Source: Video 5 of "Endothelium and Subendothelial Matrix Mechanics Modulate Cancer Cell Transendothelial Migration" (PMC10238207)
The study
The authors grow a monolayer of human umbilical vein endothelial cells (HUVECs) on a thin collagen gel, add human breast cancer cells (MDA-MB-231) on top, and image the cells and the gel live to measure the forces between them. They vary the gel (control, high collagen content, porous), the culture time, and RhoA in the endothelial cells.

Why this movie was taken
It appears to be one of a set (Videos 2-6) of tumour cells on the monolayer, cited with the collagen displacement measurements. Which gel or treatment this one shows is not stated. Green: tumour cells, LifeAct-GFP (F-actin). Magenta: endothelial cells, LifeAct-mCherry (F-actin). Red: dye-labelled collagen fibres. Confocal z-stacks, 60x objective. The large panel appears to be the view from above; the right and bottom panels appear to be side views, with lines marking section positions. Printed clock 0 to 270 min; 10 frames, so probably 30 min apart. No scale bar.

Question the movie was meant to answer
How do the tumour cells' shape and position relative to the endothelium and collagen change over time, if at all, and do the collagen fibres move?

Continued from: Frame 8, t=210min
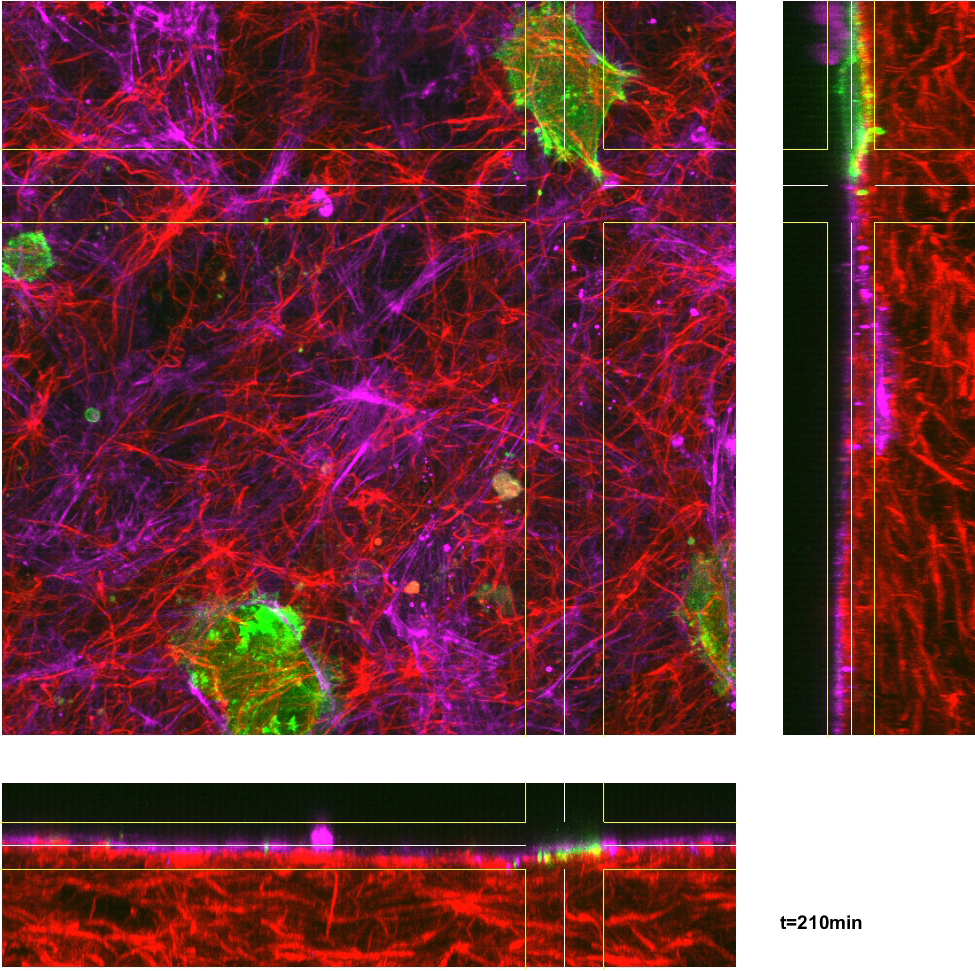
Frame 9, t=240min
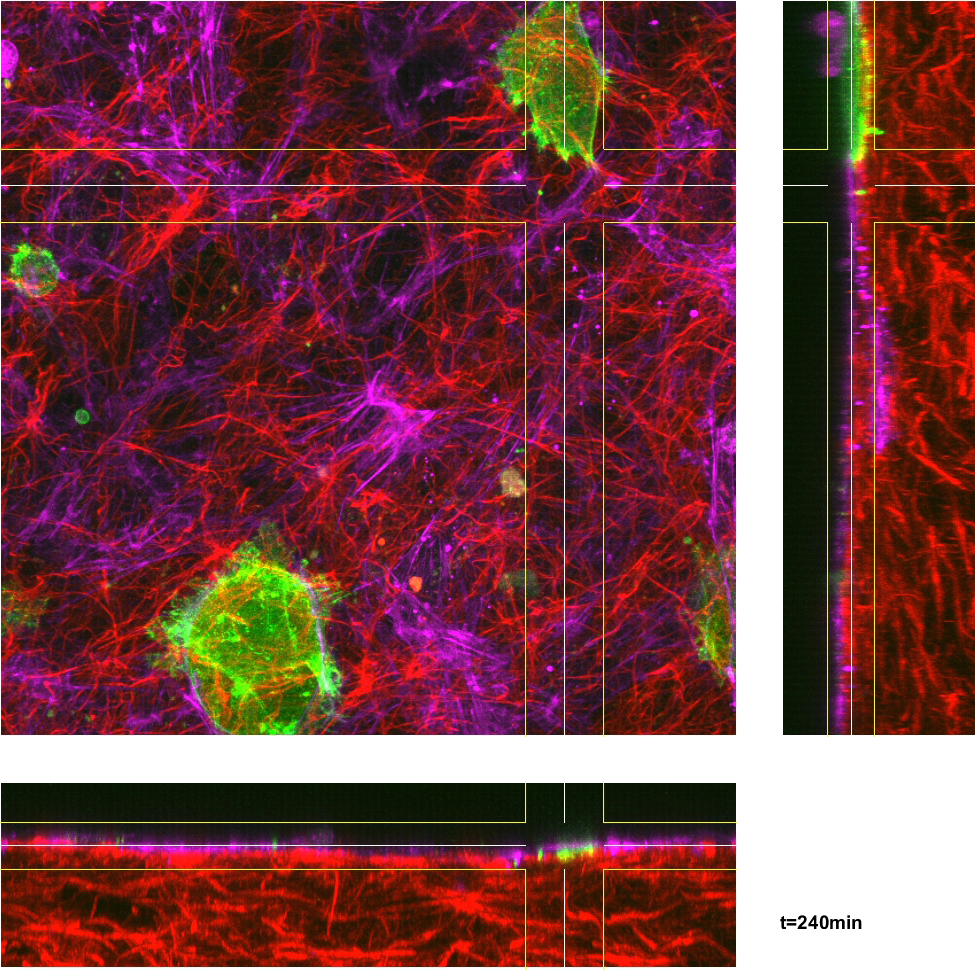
The endothelial opening at the lower edge keeps growing, mostly lengthening. Its visible area rises by about half as its top moves on by about two-thirds of a round cell's diameter, while the cables on its two flanks stay about as far apart. The tumour cells filling it push outward beneath the rim: their F-actin extends past the curved HUVEC cables on both flanks and at the top as spiky lobes, while the large central ruffles have broken up. Actin assembly has probably shifted to the invading margin, as in the first cell's crossing. Bright internal boundaries fit more than one tumour cell sharing the gap. Rim tension and tumour spreading may both contribute, and no section confirms depth.

The first cell has drawn in its side corners and become a smoother oval, flat on the collagen, consistent with continued myosin-driven retraction, although part of it now lies outside the field. A small rounded cell at the left edge has gained a ragged F-actin fringe, perhaps early spreading.

The HUVEC fan has opened into several foci, and the rounded endothelial body has left the section, fitting a loose fragment. The main collagen bundles hold position, even beside the growing gap.

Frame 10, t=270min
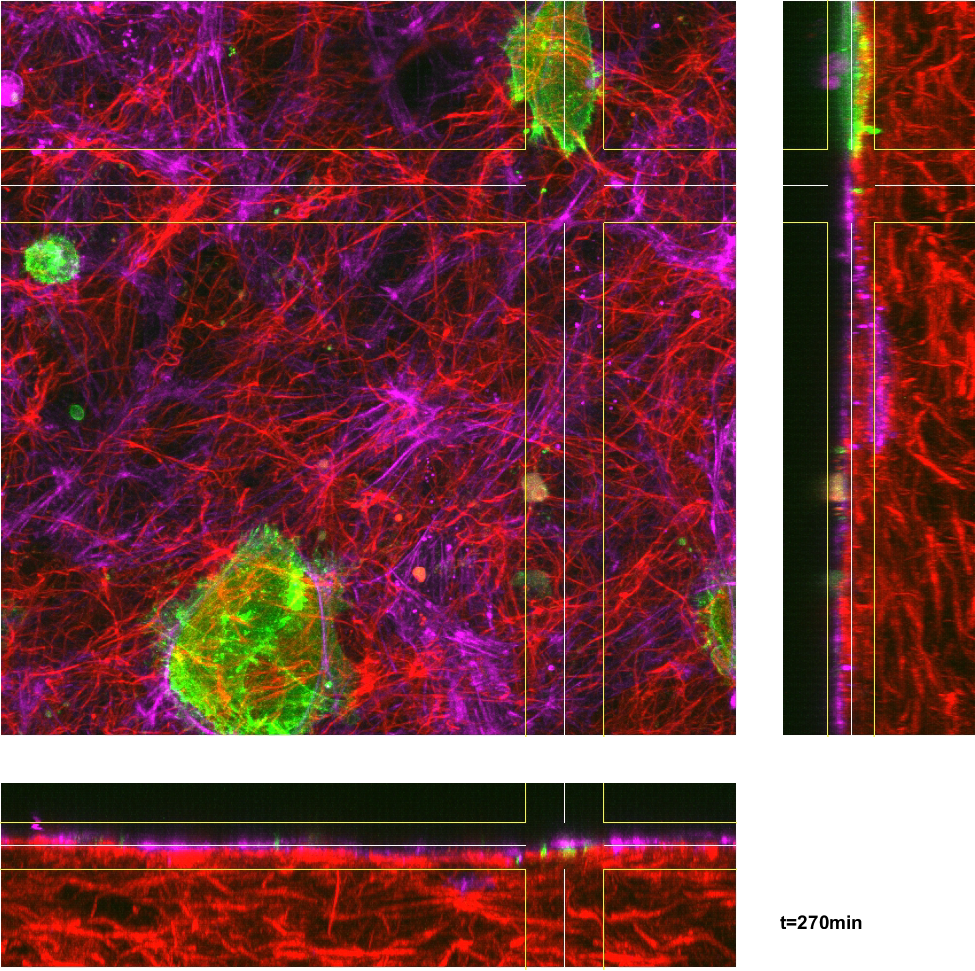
The endothelial opening held by the tumour cells has widened further. One curved HUVEC cable has moved outward by about a quarter of a round cell's diameter while the opposite one and the top have stayed put, so growth has slowed and become one-sided; tumour-cell pushing or HUVEC contraction could each explain this. The spiky lobes beyond the moving cable have shortened or been overtaken, whereas a smoother tumour F-actin sheet extends past the other, and the top has become a pointed, ruffled lobe. Depth remains untested here.

The first cell continues to narrow beneath the endothelium, still flat on the collagen and partly beyond the field edge, so 270 minutes has brought crossing and lateral spreading, then retraction, but no lasting deep invasion. The small rounded cell has shifted and lost its ragged fringe, so my suggestion of early spreading was premature.

HUVEC foci partly regather, and a patch of endothelial actin shows more clearly within the gel in one side view, perhaps a process entering the matrix. The main collagen bundles nevertheless keep their pattern; early shifts on the far side have partly relaxed, so traction has moved fibres modestly without reorganising the gel.

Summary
Tumour cells adhere to a contractile HUVEC sheet, pass through openings in it and spread on the collagen beneath. At 0 min the sectioned cell was round on the endothelium; by 30 min it had polarised and broadened its base. At 60 min it had F-actin beneath the sheet, with its body above a small oval gap in HUVEC actin. The gap lengthened at 90 min, lined by tumour F-actin, as the body shrank. By 120 min the body was gone from above and HUVEC stress fibres again covered the site. An arm extended by 150 min proved to be a tail: it thinned at 180 min and had retracted by 210 min, and the cell narrowed, partly out of the field, through 270 min. A second cell spread at 150 min, then withdrew toward the field edge. At the lower edge, a group of at least two tumour cells met a different outcome: a hole about half a round cell's diameter across opened inside one cell's F-actin ring at 180 min, grew about fourteen-fold in visible area by 210 min and kept enlarging to 270 min without closing. HUVEC stress fibres and foci reorganised throughout.

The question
The movie answers largely. Shape change is clear: the sectioned cell goes from round (0 min) to lobed (60 min), broad with a tail (150 min) and compact (210–270 min). Its move from above to beneath the endothelium is well supported by the side views and by a gap that is seen at 60 and 90 min and has closed by 120 min; whether it lay between or through HUVECs is not resolved. Its F-actin reached about half a cell diameter below the sheet at 60 min, then drew back to the gel surface, so there is no lasting deep invasion. Collagen fibres do move, modestly: from 30 to 90 min those far from the crossing cell slid together, reaching about a tenth to a fifth of a cell diameter from their starting places, probably under endothelial traction, and later shifts were smaller. The bundle pattern persists, and no distinct pull centred on the first cell was found. The other cells' depths are untested. The coarse, open fibres most resemble the gel labelled porous in Video 1, but this movie is unlabelled. Other videos of the set also show a body above actin beneath the sheet before the cell flattens under it.

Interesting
1. A small tumour F-actin spur points into the collagen at nearly the same place from 120 to 270 min while the cell reshapes. From above it lines up with fixed puncta that lie at or just outside the cell's margin at 150–180 min, favouring a shed remnant or a lasting adhesion over an advancing protrusion. Moderate confidence in its fixed position, low in its identity; test with cortactin, MT1-MMP and paxillin labelling and a collagen-degradation probe.

2. Two openings behave differently: the first cell's gap stays narrow and reseals within an hour or so, while the one at the lower edge runs away to about two round-cell diameters with cables along its rim. More than one tumour cell in the gap, or higher local HUVEC tension, could explain this. HUVEC gaps that enlarge and are filled by MDA-MB-231 cells have been reported (PMC4183660), and endothelial contractility promotes tumour-induced gaps in a melanoma model (PMC5385522). Confident of the gaps, unsure of the cause; test with VE-cadherin and phospho-myosin imaging, laser cutting of the cable and endothelial RhoA inhibition.

3. Endothelial actin lies within the gel from 0 min as a separate layer beneath the continuing sheet, away from the sectioned tumour cell. It could be sprouting, a fold or a cell beneath the sheet. Confident of its presence, unsure of its identity; test with nuclear and membrane labels, tumour-free controls and full z-stacks.

